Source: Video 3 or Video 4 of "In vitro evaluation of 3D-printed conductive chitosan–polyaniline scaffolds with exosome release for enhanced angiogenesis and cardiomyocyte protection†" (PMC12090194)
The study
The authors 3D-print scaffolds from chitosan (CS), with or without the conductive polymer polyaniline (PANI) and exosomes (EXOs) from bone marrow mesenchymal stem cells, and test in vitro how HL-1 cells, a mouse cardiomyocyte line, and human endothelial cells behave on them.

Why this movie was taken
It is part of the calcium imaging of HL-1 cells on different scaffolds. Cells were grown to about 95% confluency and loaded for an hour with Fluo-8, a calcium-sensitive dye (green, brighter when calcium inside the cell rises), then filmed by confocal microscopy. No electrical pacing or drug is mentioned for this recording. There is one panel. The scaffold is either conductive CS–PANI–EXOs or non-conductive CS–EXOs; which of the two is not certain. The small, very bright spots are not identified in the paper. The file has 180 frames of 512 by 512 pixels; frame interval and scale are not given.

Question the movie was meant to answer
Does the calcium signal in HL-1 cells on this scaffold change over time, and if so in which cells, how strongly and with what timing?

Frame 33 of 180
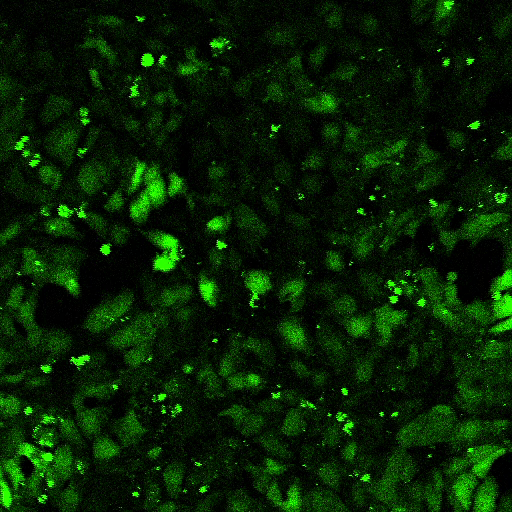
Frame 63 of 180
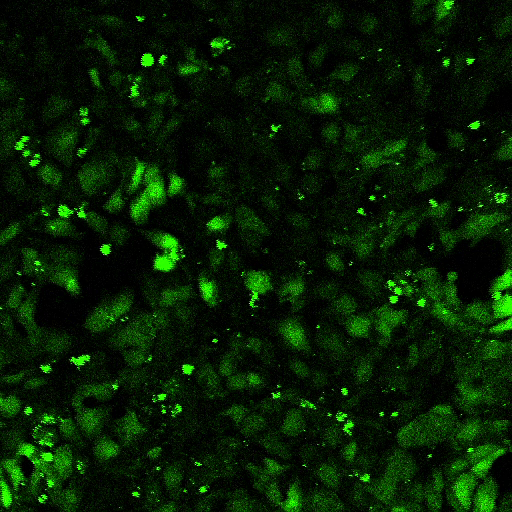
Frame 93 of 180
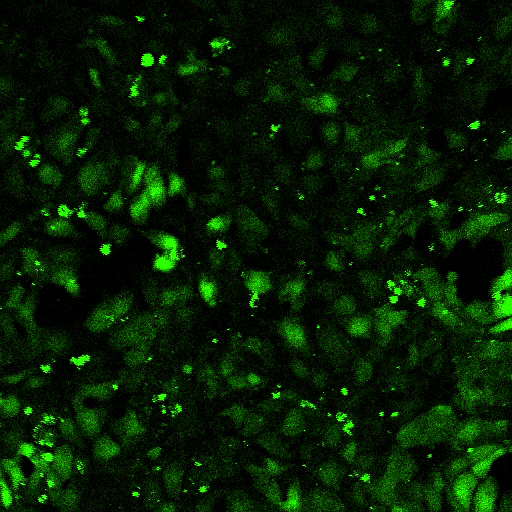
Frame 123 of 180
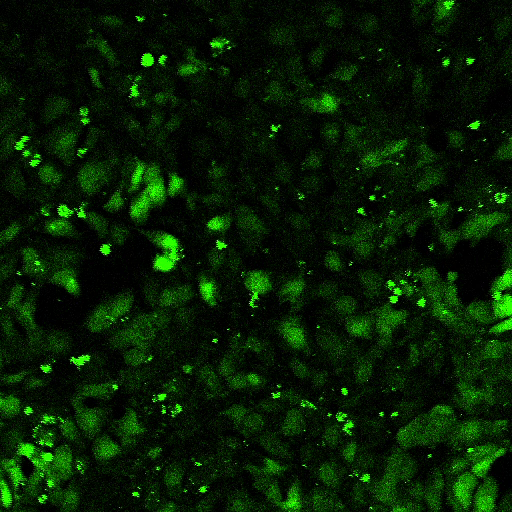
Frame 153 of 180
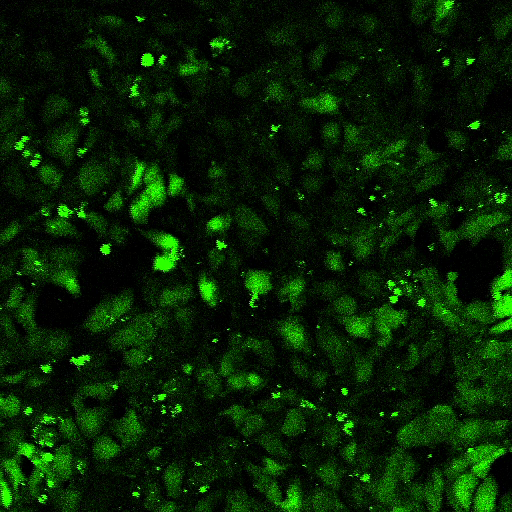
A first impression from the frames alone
The side that fires first switches in long runs, and right-led runs are mostly slower. Seen: cells on the right fire first around frames 19, 37-41, 105-119 and 134-137. Cells on the left lead through most of frames 51-101 and from 152 to the end. Left-led flashes come mostly about 3 frames apart; the slowest, 4-5 frames apart, are mostly right-led. In frame 118 the right and lower cells are up while the gap-side cluster is still low; frame 180 shows the opposite order. Known: in a coupled cardiac sheet the fastest pacemaker normally captures the rest. Inference: at least two spontaneous sources outside the field compete, and the slower one takes over when the faster one falls silent or is blocked. A wandering re-entrant wave could produce similar switches.

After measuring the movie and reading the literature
Heart-cell sheet alternates which side beats first
In one sheet of heart-like cells each calcium flash is a travelling wave that comes in runs from the left or from the right, and in this single recording right-led waves usually, but not always, followed a longer wait.

What cannot be tested here comes first: the drivers lie outside the field, no blocker or wide-field recording exists, and only one movie shows switching. What follows concerns 49 flashes of one HL-1 sheet.

The sheet does not flash as one block. Where a flash straddles two frames, a sharp front separates cells that have risen from cells that have not. In frames 65, 75, 85, 101, 155 and 161 the left is up first; in 19, 37, 106, 134 and 137 it is the right. For other flashes I inferred direction from decay, because the side that fired first has faded further. This agreed with 25 of 28 visibly split flashes, and simulated fixed waves, sampled and scanned in the same way, gave the wrong side in 0 of 49. In all, 26 flashes were left-led, 11 right-led and 12 undirected, in 8 runs against 24 expected by chance. The switching is real.

The timing link is weaker. A wait of more than 3.7 frames preceded 8 of 11 right-led and 1 of 26 left-led flashes. But tests that preserve the runs give p between 0.02 and 0.12 depending on the cut-off, and my method alone produces a correlation of about -0.2 of the observed -0.46. Flash 15 follows the longest gap and is left-led; 149 follows a five-frame gap and is almost undirected; 134 and 137 are right-led at the fast rate.

Competition between at least two spontaneous sources is the likeliest cause, about 65%. Three of four right-led runs began after a gap of 4.5 frames or more, as take-over would predict. Wandering re-entry, for which regular trains are the published sign in HL1-6 colonies, and one source with changing block are not excluded.

The paper measures one spot and does not mention direction in the calcium section; Figs 5 and 6 do not show it. Peak times in Fig. 5b match this movie at 0.437 s per frame, so it is very probably the CS-PANI-EXOs recording. The CS-EXOs movie shows 20 of 20 flashes at four-frame spacing and no switch, but one camera-locked movie cannot support a scaffold effect.

Switching origins, the link to interval and the take-over explanation are all published for mouse ventricular monolayers, with related findings in rat and stem-cell sheets. What remains new is an example in HL-1 cells on a scaffold, and a caution that a one-spot trace hides changes of leader.

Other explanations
1) Sampling or line-scan illusion of left/right (about 2%): seen fronts and decay agree in 25 of 28 and simulation gives 0 of 49 wrong signs. The vertical component is not trusted: bottom cells light first in both front types, as a downward scan would produce.
2) Re-entry that wanders or alternates with focal triggers (about 20%): regular same-direction trains meet the criterion used for HL1-6 colonies. No rotation is visible and gaps are not explained, but the field is too small and frames too slow to exclude it.
3) One distant source with intermittent block and a changed route into the field (about 13%): would fit slowed flash 101 then the gap and reversal at 106; right-led beats at the fast rate (134, 137) do not exclude it.
Separately, chance or slow drift alone producing the interval-direction link: about 25%, given shift p 0.02-0.12 and the simulated bias.

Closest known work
Nearest: PMC9541716 (opened): spontaneous mouse ventricular monolayers on electrode arrays; origin switches often, direction change correlates with interval (rho 0.169), and take-over by another region when the leader slows is the stated explanation. Same phenomenon and reasoning; differs in cells, substrate and method. Left as new: an example in HL-1 cells on a chitosan-based scaffold.
PMC4452796 (opened): rat monolayers, calcium mapping, up to three initiation sites in 30 s, more on PDMS than glass.
PMC8920264 (opened) and PMC9135279 (opened): pacemaker translocations, with stable periods, on electrode arrays.
PMC6004038 (opened): HL1-6 colonies with several triggers giving wavefronts of differing direction, plus re-entry; nearest in cell type.

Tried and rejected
Tile-by-tile decay constants were too noisy (1.0-5.3 frames), so one common constant was used. The vertical gradient (+0.6 to +1.2 in all flashes) mixes scan correction and static offsets and was discarded. The peak-frame left-right estimate fails when one side has not fired. Rank-test p values (0.0007) are not relied on because beats within runs are not independent. A drop in p by choosing the 0.2 cut-off was checked and is not stable across cut-offs.

